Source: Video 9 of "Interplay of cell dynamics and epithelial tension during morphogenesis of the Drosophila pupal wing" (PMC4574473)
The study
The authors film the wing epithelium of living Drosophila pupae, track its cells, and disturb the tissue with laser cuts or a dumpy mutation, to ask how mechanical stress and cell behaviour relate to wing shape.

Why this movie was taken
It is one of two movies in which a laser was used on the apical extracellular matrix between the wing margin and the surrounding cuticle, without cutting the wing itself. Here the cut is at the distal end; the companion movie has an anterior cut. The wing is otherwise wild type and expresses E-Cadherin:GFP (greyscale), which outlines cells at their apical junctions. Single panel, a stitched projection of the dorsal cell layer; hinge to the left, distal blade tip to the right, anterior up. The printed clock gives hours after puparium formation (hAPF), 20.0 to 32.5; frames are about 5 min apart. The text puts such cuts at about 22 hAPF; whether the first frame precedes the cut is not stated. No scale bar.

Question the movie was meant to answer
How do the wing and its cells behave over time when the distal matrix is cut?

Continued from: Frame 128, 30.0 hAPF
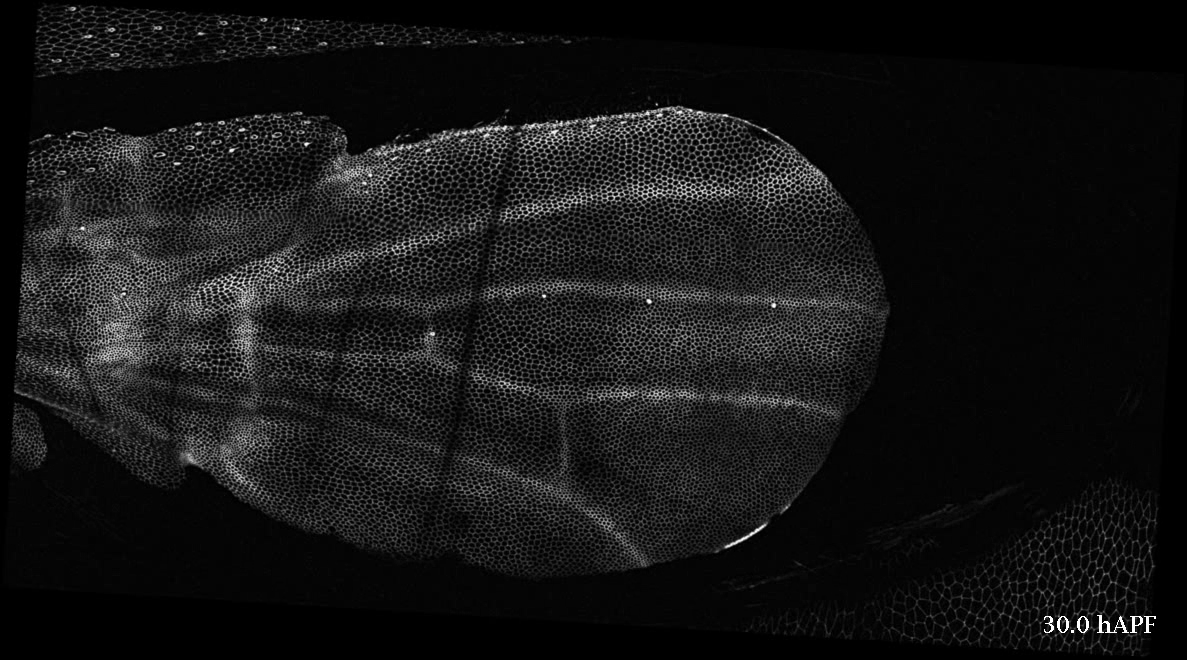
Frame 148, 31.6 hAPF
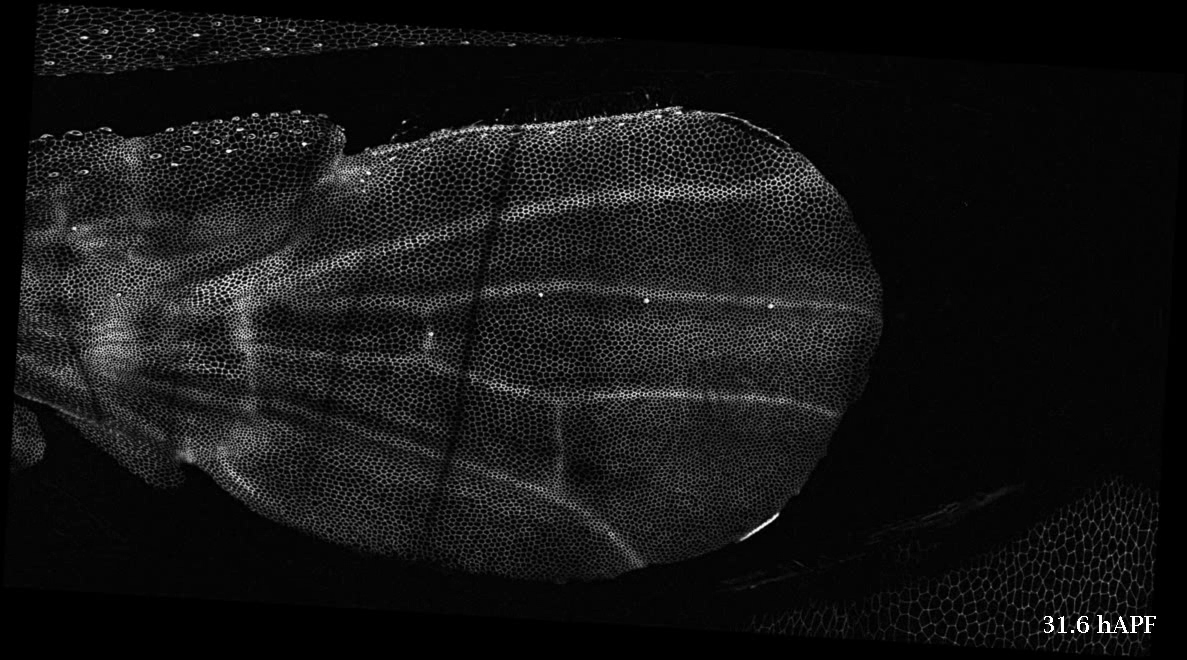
The hinge is still drawn toward the body, but very little of that movement now reaches the blade. The anterior landmark near the body moves steadily by about a cell, a central hinge spot by roughly half that, and the transverse band, crossvein sensillum and L3 sensilla by a fraction of a cell. The hinge stretch proximal to the band is therefore lengthening slightly or shearing, rather than shortening, while the proximal stretch seen in the blade has nearly stopped. The system is probably close to a force balance in which hinge and blade resist together.

The distal margin and the most distal sensillum retreat together by about half a cell, so tip length is still unchanged. Blade width is essentially unchanged, leaving the tip broad and rounded, and the blade cells keep the weakly elongated to isotropic shapes they had reached earlier.

Differentiation continues: tiny cadherin-positive spots project more clearly beyond the anterior margin, probably emerging bristles, and the posterior crossvein remains a narrow file.

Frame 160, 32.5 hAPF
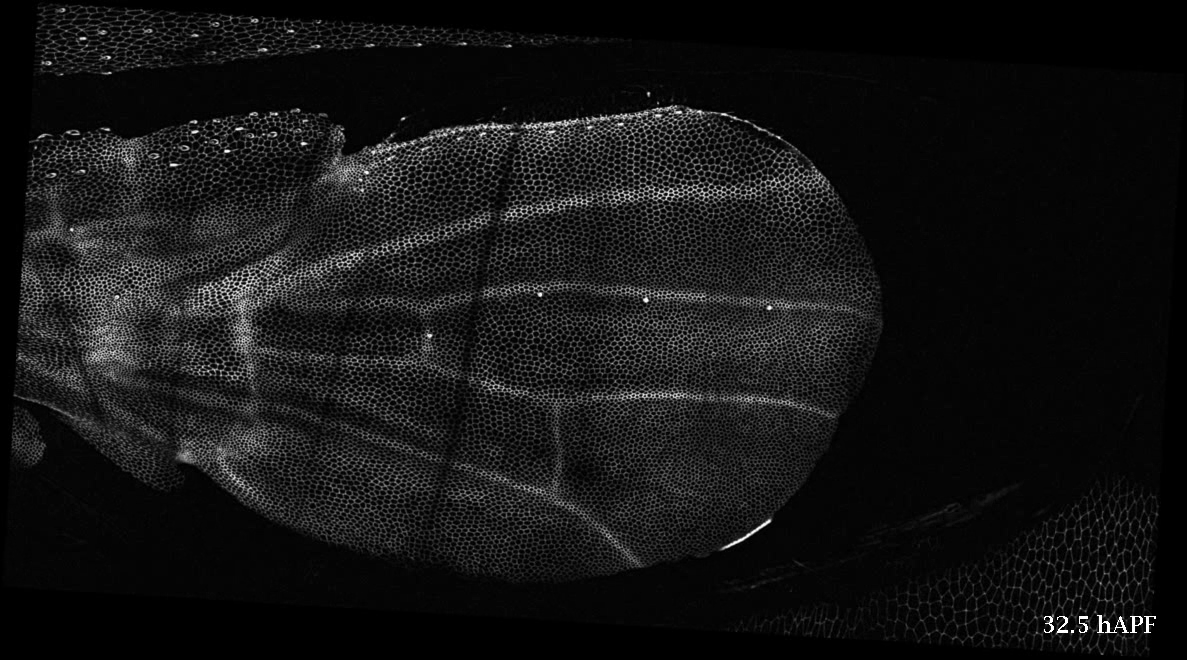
The wing has essentially settled into its final shape for this movie: the hinge still creeps toward the body by a fraction of a cell, and the L3 sensilla, crossvein sensillum and distal margin follow by even less. Sensillum spacing, blade width and the rounded tip are unchanged, so hinge pull and tissue resistance are probably close to balance. The slight posterior bias persists, with the posterior crossvein and the end of L5 moving a little more than L3.

The blade ends broad and blunt, well back from the cuticle. Its intervein cells form a compact, fairly regular lattice, nearly isotropic in the distal half and with only weak proximal-distal elongation left in the proximal blade. This is the outcome expected if distal matrix anchorage is needed to turn hinge contraction into blade lengthening; most of the pull went into displacing the blade, with a proximal stretch of about a sixth that built up gradually between 21.3 and 30.0 hAPF. In the same study's uncut wing the tip stays in place over these hours, which supports that reading, though it is a single wing. Veins and margin sensory organs still formed, so these patterning steps do not require normal elongation.

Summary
Hinge contraction pulls the wing epithelium proximally through its cadherin junctions. Matrix tethers at the margin normally resist, so the blade stretches. Here the pull mainly displaced a poorly held blade. The retreat was fastest from 20.0 to 21.3 hAPF, at roughly three cells per hour along L3, slowed continuously, had covered about two thirds or slightly more of its distance by 25.3 hAPF, and had nearly stopped by 32.5 hAPF. Meanwhile the visible hinge shortened by almost a third until about 30 hAPF and narrowed at its notches. Its apices became smaller, mostly before 22.4 hAPF in the large-celled distal patch, suggesting constriction as one contributor.

Deformation within the blade was uneven. From 21.3 to 30.0 hAPF the proximal blade, between the hinge boundary and the first L3 sensillum, lengthened by about a sixth, whereas the two distal L3 sensilla drew together by about a tenth over the whole movie. The blade as a whole gained only a few per cent in length, and its width barely changed. Cells of the proximal and central blade began elongated along the proximal-distal axis and lost about half of that elongation by 26.8 to 28.4 hAPF, while cells at the tip stayed compact. Probable mitoses waned, veins narrowed, both crossveins appeared and margin bristles emerged.

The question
Largely answered in outline. With the distal matrix cut, the tip withdraws from the cuticle and the blade finishes broad and blunt, with little net lengthening or narrowing (compare 20.0, 25.3 and 32.5 hAPF). In the same study's uncut wing, the tip stays in place and the outermost L3 sensilla move apart by about a fifth between 20 and 28 hAPF; here they end slightly closer together. Central blade cells also reach stronger elongation in the uncut wing at 21 to 22 hAPF than here. Proximal stretch and distal shortening therefore fit loss of distal resistance while other restraint remains. The junctional network stays continuous.

The cut itself and any recoil are not visible. Retreat is under way in the earliest frames and the gap to the cuticle is already wide, so the cut was probably made before the movie starts. The comparison is one wing against one. Neighbour exchange and division orientation still need cell tracking to measure.

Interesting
1. Tissue along the anterior margin near its distal corner moved only about 40 to 60% as far as the L3 sensilla, so the tissue between margin and L3 was sheared. Anterior tethers probably survived the distal cut. Moderately sure, because cell patches as well as the outline lag, but the same lag has not been measured in an uncut wing. Imaging tagged Dumpy and cutting the matrix there would test it.

2. The distal L3 sensilla converged while proximal tissue stretched, the opposite of the uncut wing, where they spread. Cells between L3 and L4 lost about a tenth of their apical area and most of their elongation, so changes in cell shape and size could explain much of it, perhaps because stress is low near the free tip. The spacing change is clear, its cause uncertain. Cell tracking, depth reconstruction and small junction cuts along L3 would separate these.

3. The posterior cluster of probable mitotic cells at 21.3 hAPF was nearly gone by 23.7 hAPF, while vein refinement continued. In the uncut wing round cells are likewise scarce, and the posterior crossvein visible, by about 23.8 hAPF, so division timing and vein patterning may follow developmental clocks that tolerate altered tension. Persistence of patterning is clear, but independence from tension is a guess. Comparing mitotic and vein reporters in stage-matched uncut and cut wings would test it.

